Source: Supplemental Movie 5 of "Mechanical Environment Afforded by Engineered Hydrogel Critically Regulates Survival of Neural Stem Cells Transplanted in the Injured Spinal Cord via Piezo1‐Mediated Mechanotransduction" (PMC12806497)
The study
The authors transplant rat neural stem cells (NSCs), mixed with an injectable hydrogel, into the injured rat spinal cord. They also grow NSCs on gels of defined stiffness to ask how the mechanical surroundings affect the cells, and whether mechanosensitive ion channels such as Piezo1 are involved.

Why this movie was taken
It is a functional test of the Piezo1 channel in cultured NSCs, originally taken from embryonic day 14 rat spinal cord. The cells sit on a very soft polyacrylamide gel (0.2 kPa) and are loaded with the calcium dye Fluo-4 AM (green, brighter when intracellular calcium rises). Yoda1, a chemical agonist of Piezo1 (100 µM in the methods), is added during confocal imaging after a baseline period (60 s in the figure legend, 30 s in the methods). The film opens with a title card; a later printed label reads "After treatment 120 s". One panel. The frame interval for this movie is not clearly stated. Scale bar 20 µm.

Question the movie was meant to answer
Does the calcium signal in these cells differ before and after Yoda1 is added, and if so, how and in which cells?

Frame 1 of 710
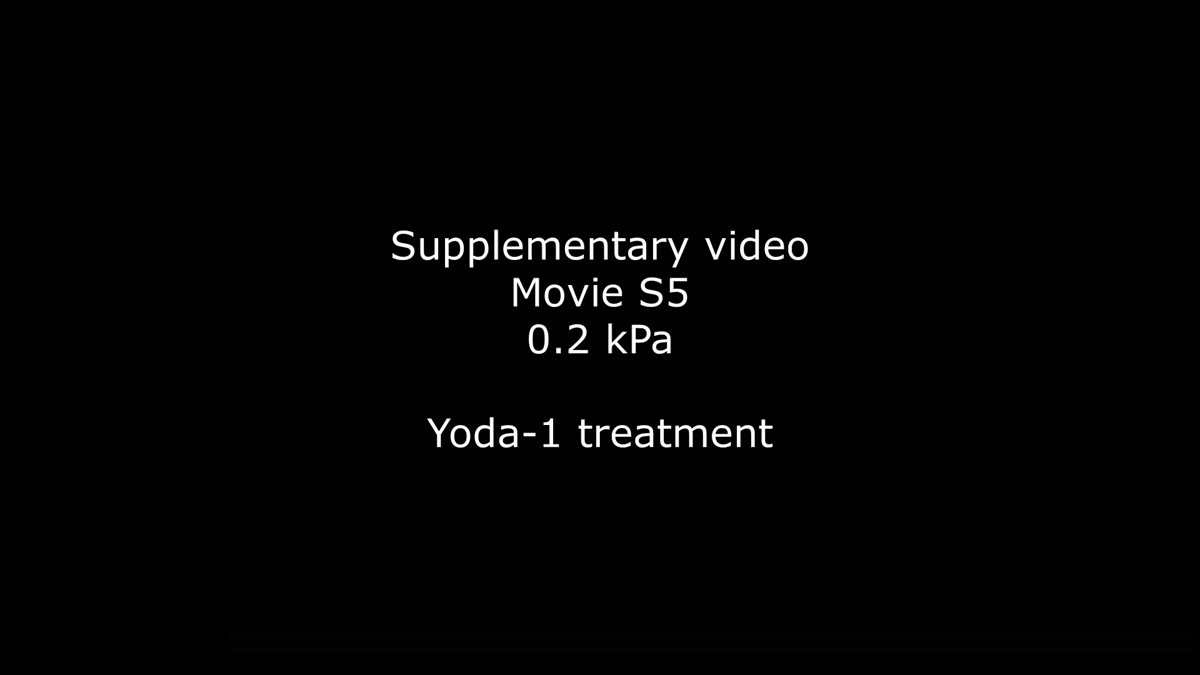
The system is a culture of neural stem cells from embryonic rat spinal cord, resting on a polyacrylamide gel of 0.2 kPa. That is very soft for culture but not softer than the tissue: atomic force microscopy gave about 130 Pa for grey and 70 Pa for white matter in mouse spinal cord (PMC4423070), although methods differ. These cells keep cytosolic calcium near 100 nM, against millimolar calcium outside, by pumping it out across the plasma membrane and into the endoplasmic reticulum. Piezo1, a trimeric cation channel curved into the membrane, opens when membrane tension flattens it, and calcium then enters down that steep gradient. Stores may amplify the entry through calcium-induced release. On a gel this soft, cells can build little traction, so Piezo1 probably gets little mechanical drive at rest.

Yoda1 sidesteps part of that limitation: in other work it shifts Piezo1 opening to lower pressure and slows its inactivation (PMC4456433). A rise in Fluo-4 after addition would therefore suggest functional channels at the membrane, although the flow of added solution could itself push on cells, and without a vehicle or blocker control Piezo1 cannot be singled out. The same work found Yoda1 solutions turning opaque above about 20 µM, so the dissolved dose at 100 µM is uncertain. Differences between cells could reflect channel abundance, membrane tension or dye loading.

The opening frame is only a title card naming the gel and the treatment, so no cells are visible and their resting calcium is still unknown.

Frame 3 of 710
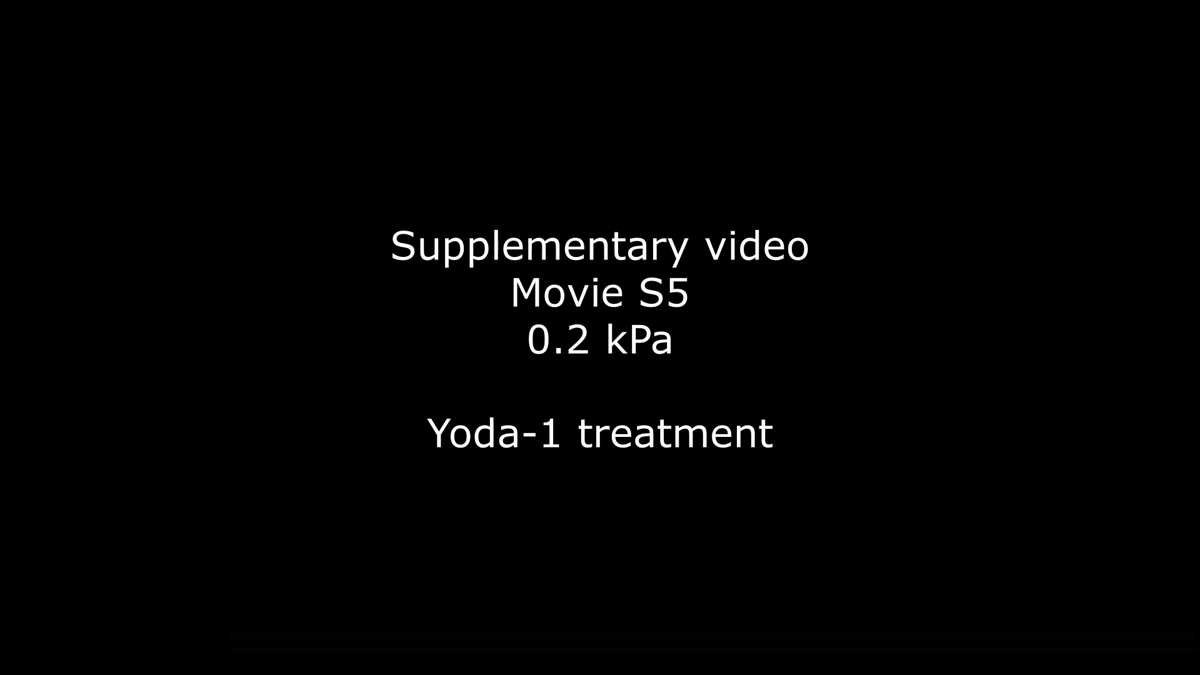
The neural stem cells are still out of view, because the title card has not changed, so this interval says nothing about their resting calcium or their response to Yoda1. No time in the experiment can be assigned to it either, and it should not be counted as part of the baseline.

What will matter once the cells appear is how steady Fluo-4 is before the agonist arrives. In other work, neural progenitors can show spontaneous calcium transients without any added drug, so a single bright cell after Yoda1 would mean little unless that cell had been quiet beforehand. Fluo-4 is also a single-wavelength dye, so each cell has to be compared with its own baseline: a cell that simply took up more dye could look brighter without holding more calcium.

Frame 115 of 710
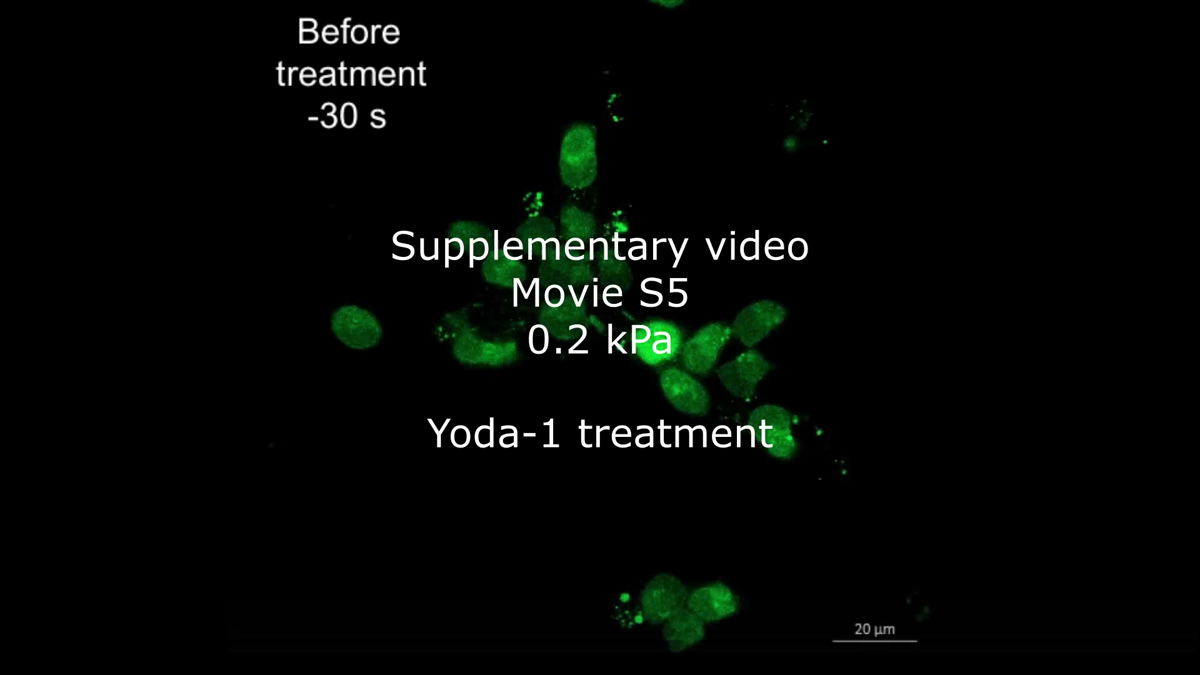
The neural stem cells are now in view at rest, labelled 30 s before treatment, which fits the 30 s baseline in the methods better than the 60 s in the legend. Most are compact, round to oval bodies about 10-15 µm long, gathered in small clusters with few visible processes, as expected if a very soft gel gives integrins little to pull against. Sparse attachment or recent plating could look the same, and Fluo-4 would show thin processes poorly.

Nearly all cells hold a dim to moderate Fluo-4 signal, so they have taken up and retained the dye. One rounded cell in the central group is much brighter than its neighbours before any Yoda1. It may be in a spontaneous transient, have high resting calcium because it is stressed, or simply carry more dye; one frame cannot tell. The bright puncta beside several cells are probably dye trapped in vesicles or cell debris, and should not be counted as calcium responses.

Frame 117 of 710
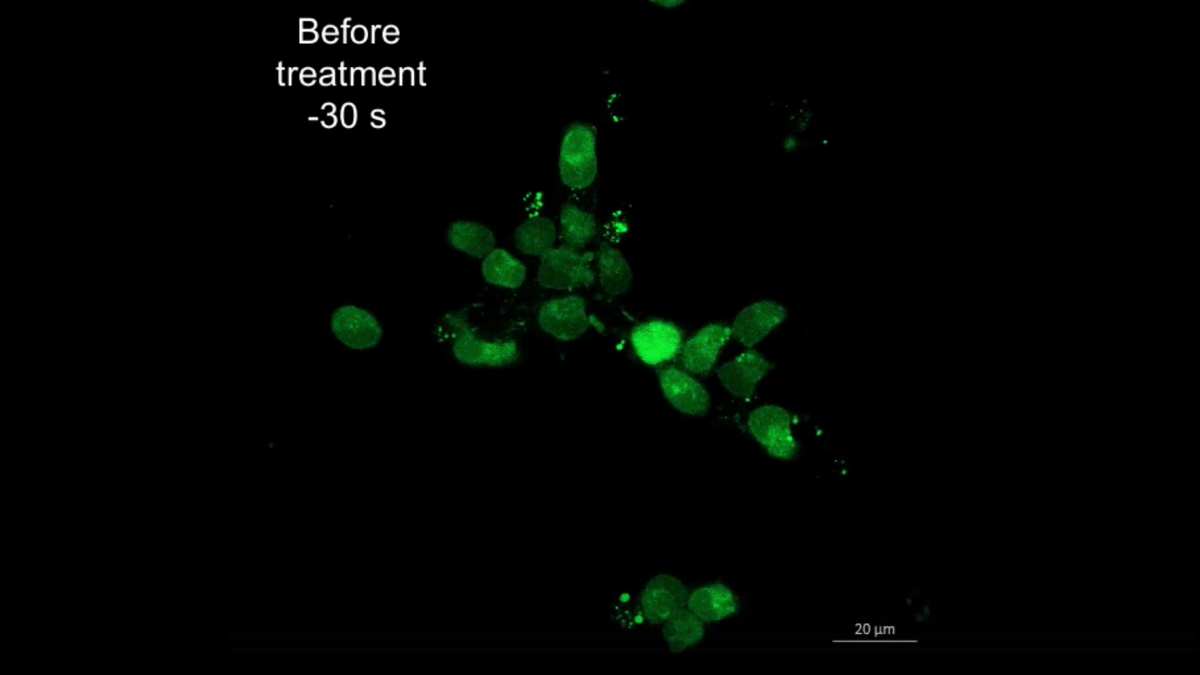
The neural stem cells show no clear calcium change here. The title has lifted off the same resting field, and the label still reads 30 s before treatment, so little or no experimental time may have passed. The steady brightness of the one strong cell therefore cannot separate a spontaneous transient from sustained high calcium or heavy dye loading. Fluo-4 fills that cell almost evenly and looks close to saturation, so a further rise after Yoda1 could be hard to see there.

The dimmer cells of the central cluster, now uncovered, have more room to report calcium entry. One has a lobed, bleb-like edge, perhaps from weak membrane-cortex attachment or stress, although overlapping fragments could look similar. Short rod-like pieces near the bright cell may be parts of thin processes. Several cells are brighter on one side, possibly because dye has collected in perinuclear organelles, so uneven signal within a cell is not itself evidence of local calcium entry.

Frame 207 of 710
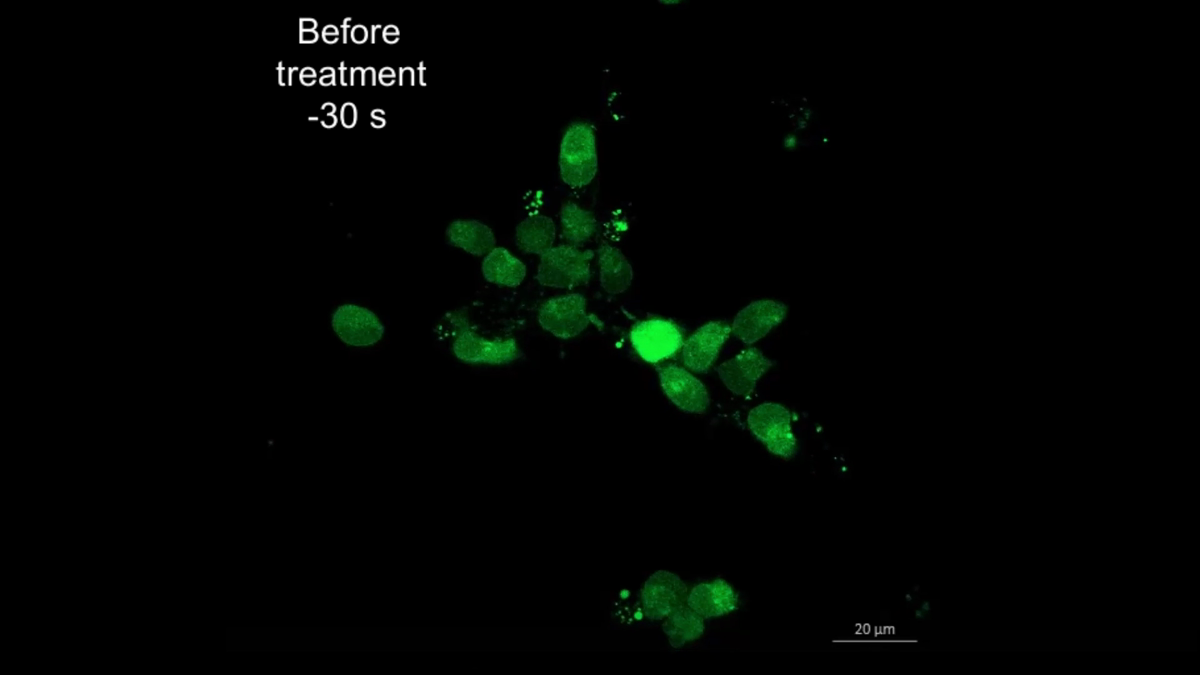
The neural stem cells stay at resting calcium through this stretch of baseline. The dimmer cells hold their Fluo-4 level, with no transient in any of them and no wave passing between touching neighbours, so pumping and leak appear balanced. That makes these cells usable as their own controls for Yoda1, although the fixed label does not reveal how many seconds were sampled.

The bright cell remains bright throughout, which favours sustained high calcium or heavy dye loading over a brief spike. It looks slightly more uniform at the end, but its signal also fluctuates earlier and is near saturation, so I would not call this a rise.

The cell with the lobed edge now has a smoother outline with one knob left. Blebs may have retracted as the actin cortex re-formed beneath the membrane, but the whole field shifted slightly at the same time, so a change of focal plane is an equally good explanation.

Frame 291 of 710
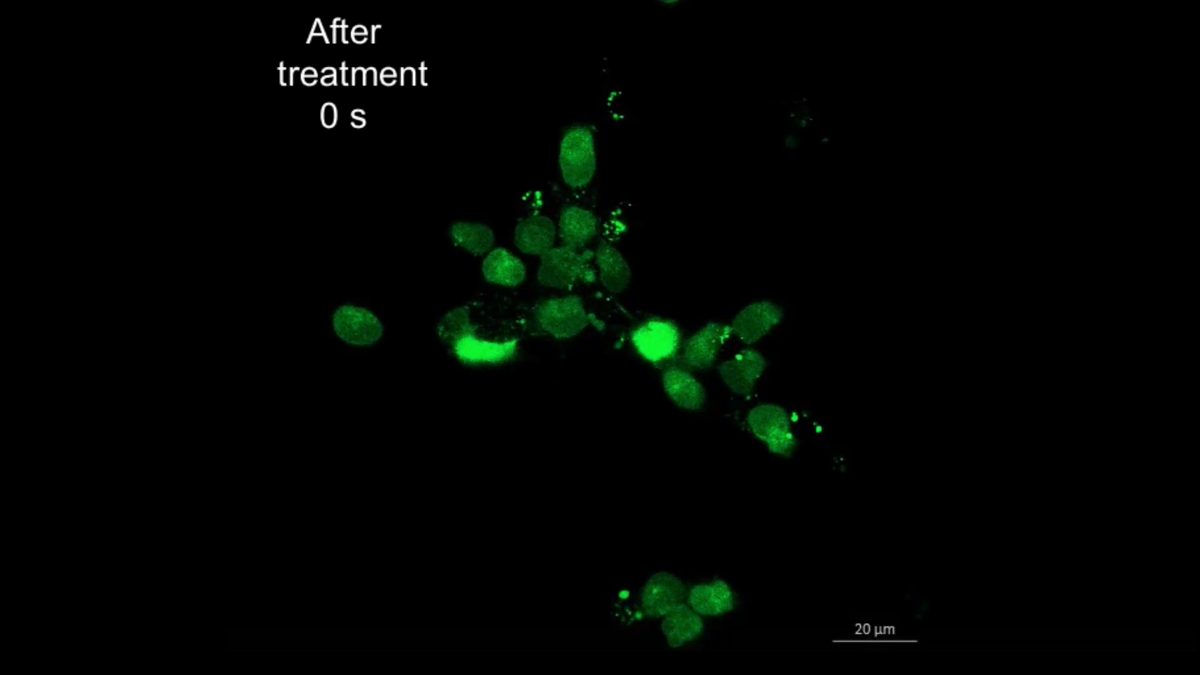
One neural stem cell now undergoes a steep calcium rise while most of its neighbours stay near baseline. The crescent-shaped cell at the edge of the main cluster was quiet through the baseline and most of this interval, then Fluo-4 nearly doubles throughout its body over a few successive scans, approaching saturation. Piezo1 opened by Yoda1, perhaps amplified by store release, could explain this. A spontaneous transient or the push of added fluid could too. If the label blocks run in real time, 30 s each, the rise begins roughly 17 s after the labelled addition and takes about 8 s.

The field drifts in focus: a few quiet cells brighten by about a fifth while another dims by as much. That would not brighten one cell so strongly while its touching neighbours stay dim. Their silence also argues against calcium spreading through gap junctions so far, and may mean fewer channels, lower membrane tension or slower drug arrival. The originally bright cell dips and recovers, so it shows no clear response.

Knobs reappear beside the lobed cell as focus shifts, weakening my earlier bleb-retraction idea.

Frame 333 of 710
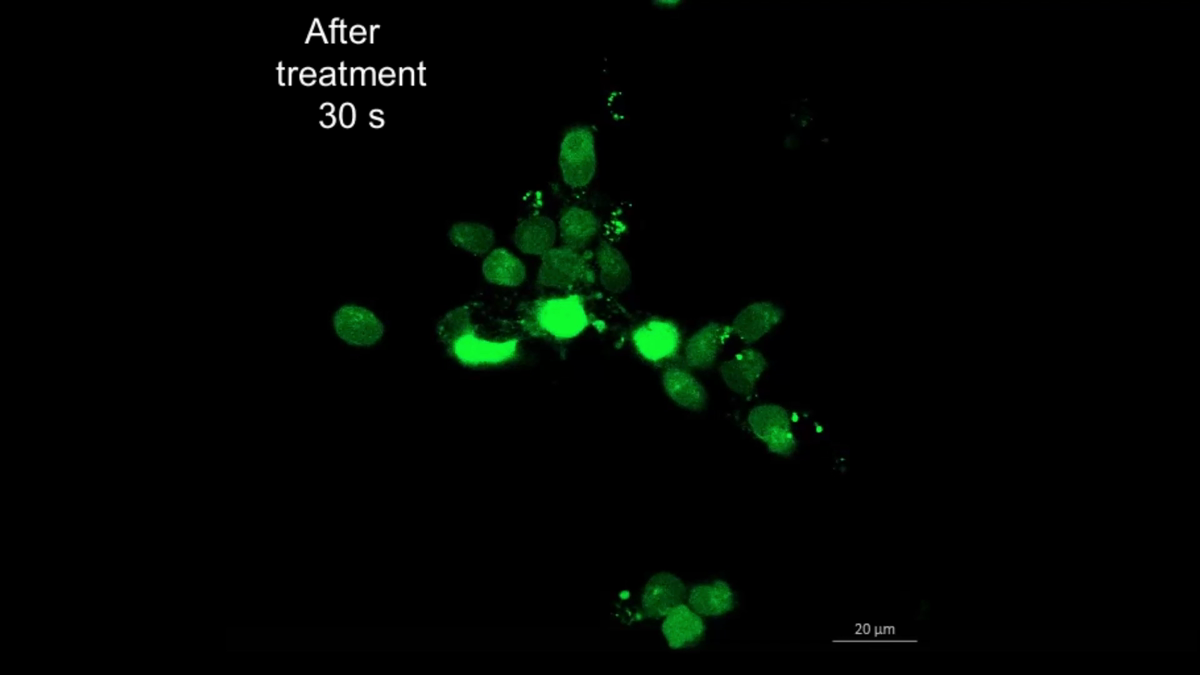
A second neural stem cell now switches to high calcium, and a third climbs to about twice its baseline, so the response is recruiting cells one at a time. The oval cell near the crescent-shaped one creeps up by about half over some 6 s, then Fluo-4 jumps almost to saturation throughout its body between one scan and the next. An adjacent knob brightened too, so it may be part of that cell. A slow foot and then so abrupt a rise suggest a threshold, perhaps Piezo1 entry triggering store release.

In the separate trio, the lowest cell brightens gradually while its two touching neighbours do not follow, which a focus shift would not readily explain. A cell cut by the margin of the field, of which only a rim is visible, also begins to brighten. The crescent cell stays high, making a brief spontaneous spike less likely. Persistent entry through Yoda1-held channels would fit, as would impaired calcium clearance, and saturation could hide partial recovery.

Most cells remain near baseline under the 30 s label. Separate onsets in different clusters argue against one gap-junction wave, but uneven drug arrival remains possible.

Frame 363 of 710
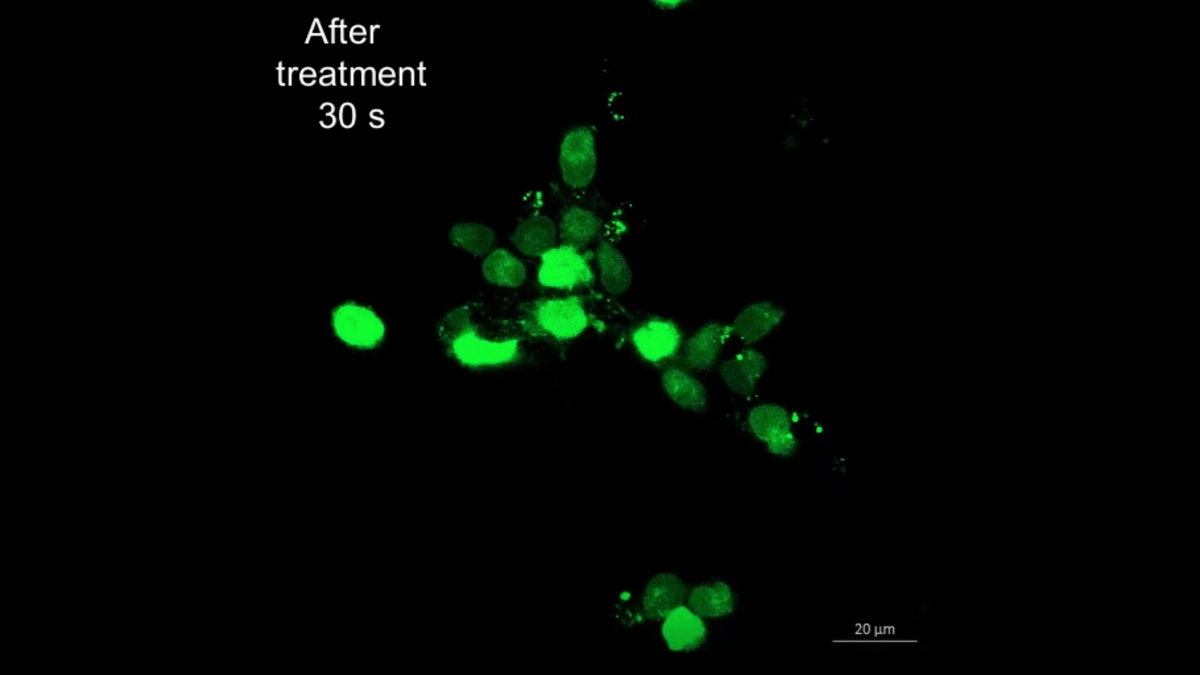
Three more neural stem cells reach high calcium, and one early responder begins to recover, so each cell is running its own timed response. The isolated cell, which touches no visible neighbour, brightens slightly and then jumps to near saturation. At nearly the same moment, roughly 40 s after the labelled addition, the rim of the cell cut by the field margin becomes several times brighter than before, although about 100 µm and many silent cells lie between them. Gap-junction spread is therefore not required, although released ATP could still act at a distance. The lobed cell in the main cluster follows later, climbing slowly before a steep rise. This slow foot and fast upstroke would fit modest entry through Yoda1-sensitised Piezo1 that then triggers store release, but neither source is identified here.

The oval cell dims as its lobed neighbour rises, dropping out of saturation while remaining above baseline. Its pumps are probably now outpacing entry and release, so not every response is a sustained plateau. The crescent cell and the isolated cell stay high.

The lowest cell of the trio climbs further while its two partners stay dim. One dim cell beside the lobed cell gains about a quarter and no more. Most other cells remain near baseline, which still allows for differences in channel number, excitability or drug arrival.

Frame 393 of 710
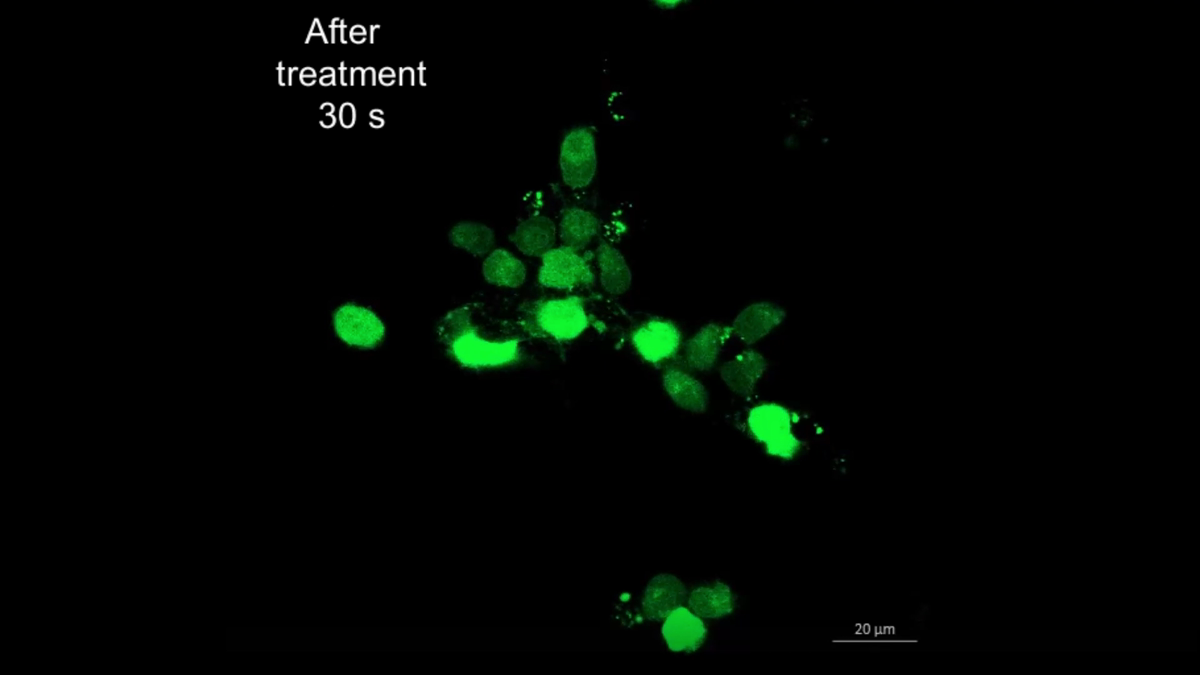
The responding neural stem cells are now moving in opposite directions, some clearing calcium while another fires for the first time. The cell at the far end of the side chain brightens slowly, then climbs steeply to near saturation late in the interval. Its attached lobe rises with it, so the two probably share one cytoplasm. This repeats the slow foot and fast upstroke seen in the lobed cell, again consistent with modest entry triggering store release, though a change in channel gating could also produce it.

The lobed cell falls steadily from near saturation, and the isolated cell declines more modestly; both remain above baseline. Extrusion and store uptake probably now exceed influx there. The oval cell reverses its earlier fall and brightens again, so its recovery was only temporary. Renewed store release or store-operated entry could explain this, as could continued Piezo1 activity.

These opposite trends argue against focus drift or bleaching. The crescent cell and the trio's lowest cell stay high, while most others remain near baseline.

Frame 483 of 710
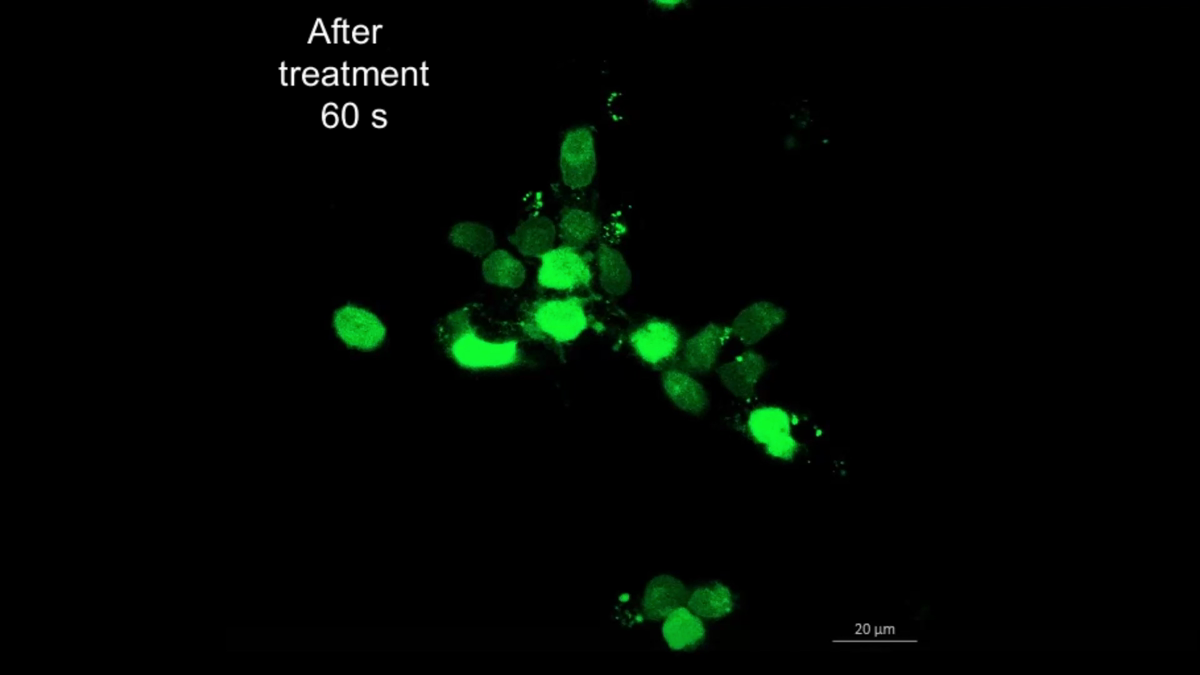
The responding neural stem cells now show repeated calcium release rather than one lasting rise. The lobed cell keeps falling at first, then climbs steeply back toward saturation, dips partly and rises again, so its earlier decline was not a final recovery. This rhythm suggests stores refilling and releasing again on top of continued entry, perhaps through Yoda1-held Piezo1, though store-operated entry would look similar.

The dim body against the crescent cell flashes to near saturation, then fades most of the way back by the interval's end. Because the crescent stays high throughout, the two probably do not share freely mixing cytoplasm; a touching neighbour is likelier. Calcium or a messenger may have crossed from the crescent, or this cell simply fired on its own.

The isolated cell rises modestly and falls again, while the trio's lowest cell clears calcium slowly. The oval and chain-end cells remain high. Most other cells still show no response under the 60 s label, so drug arrival seems less likely to be their only limit.

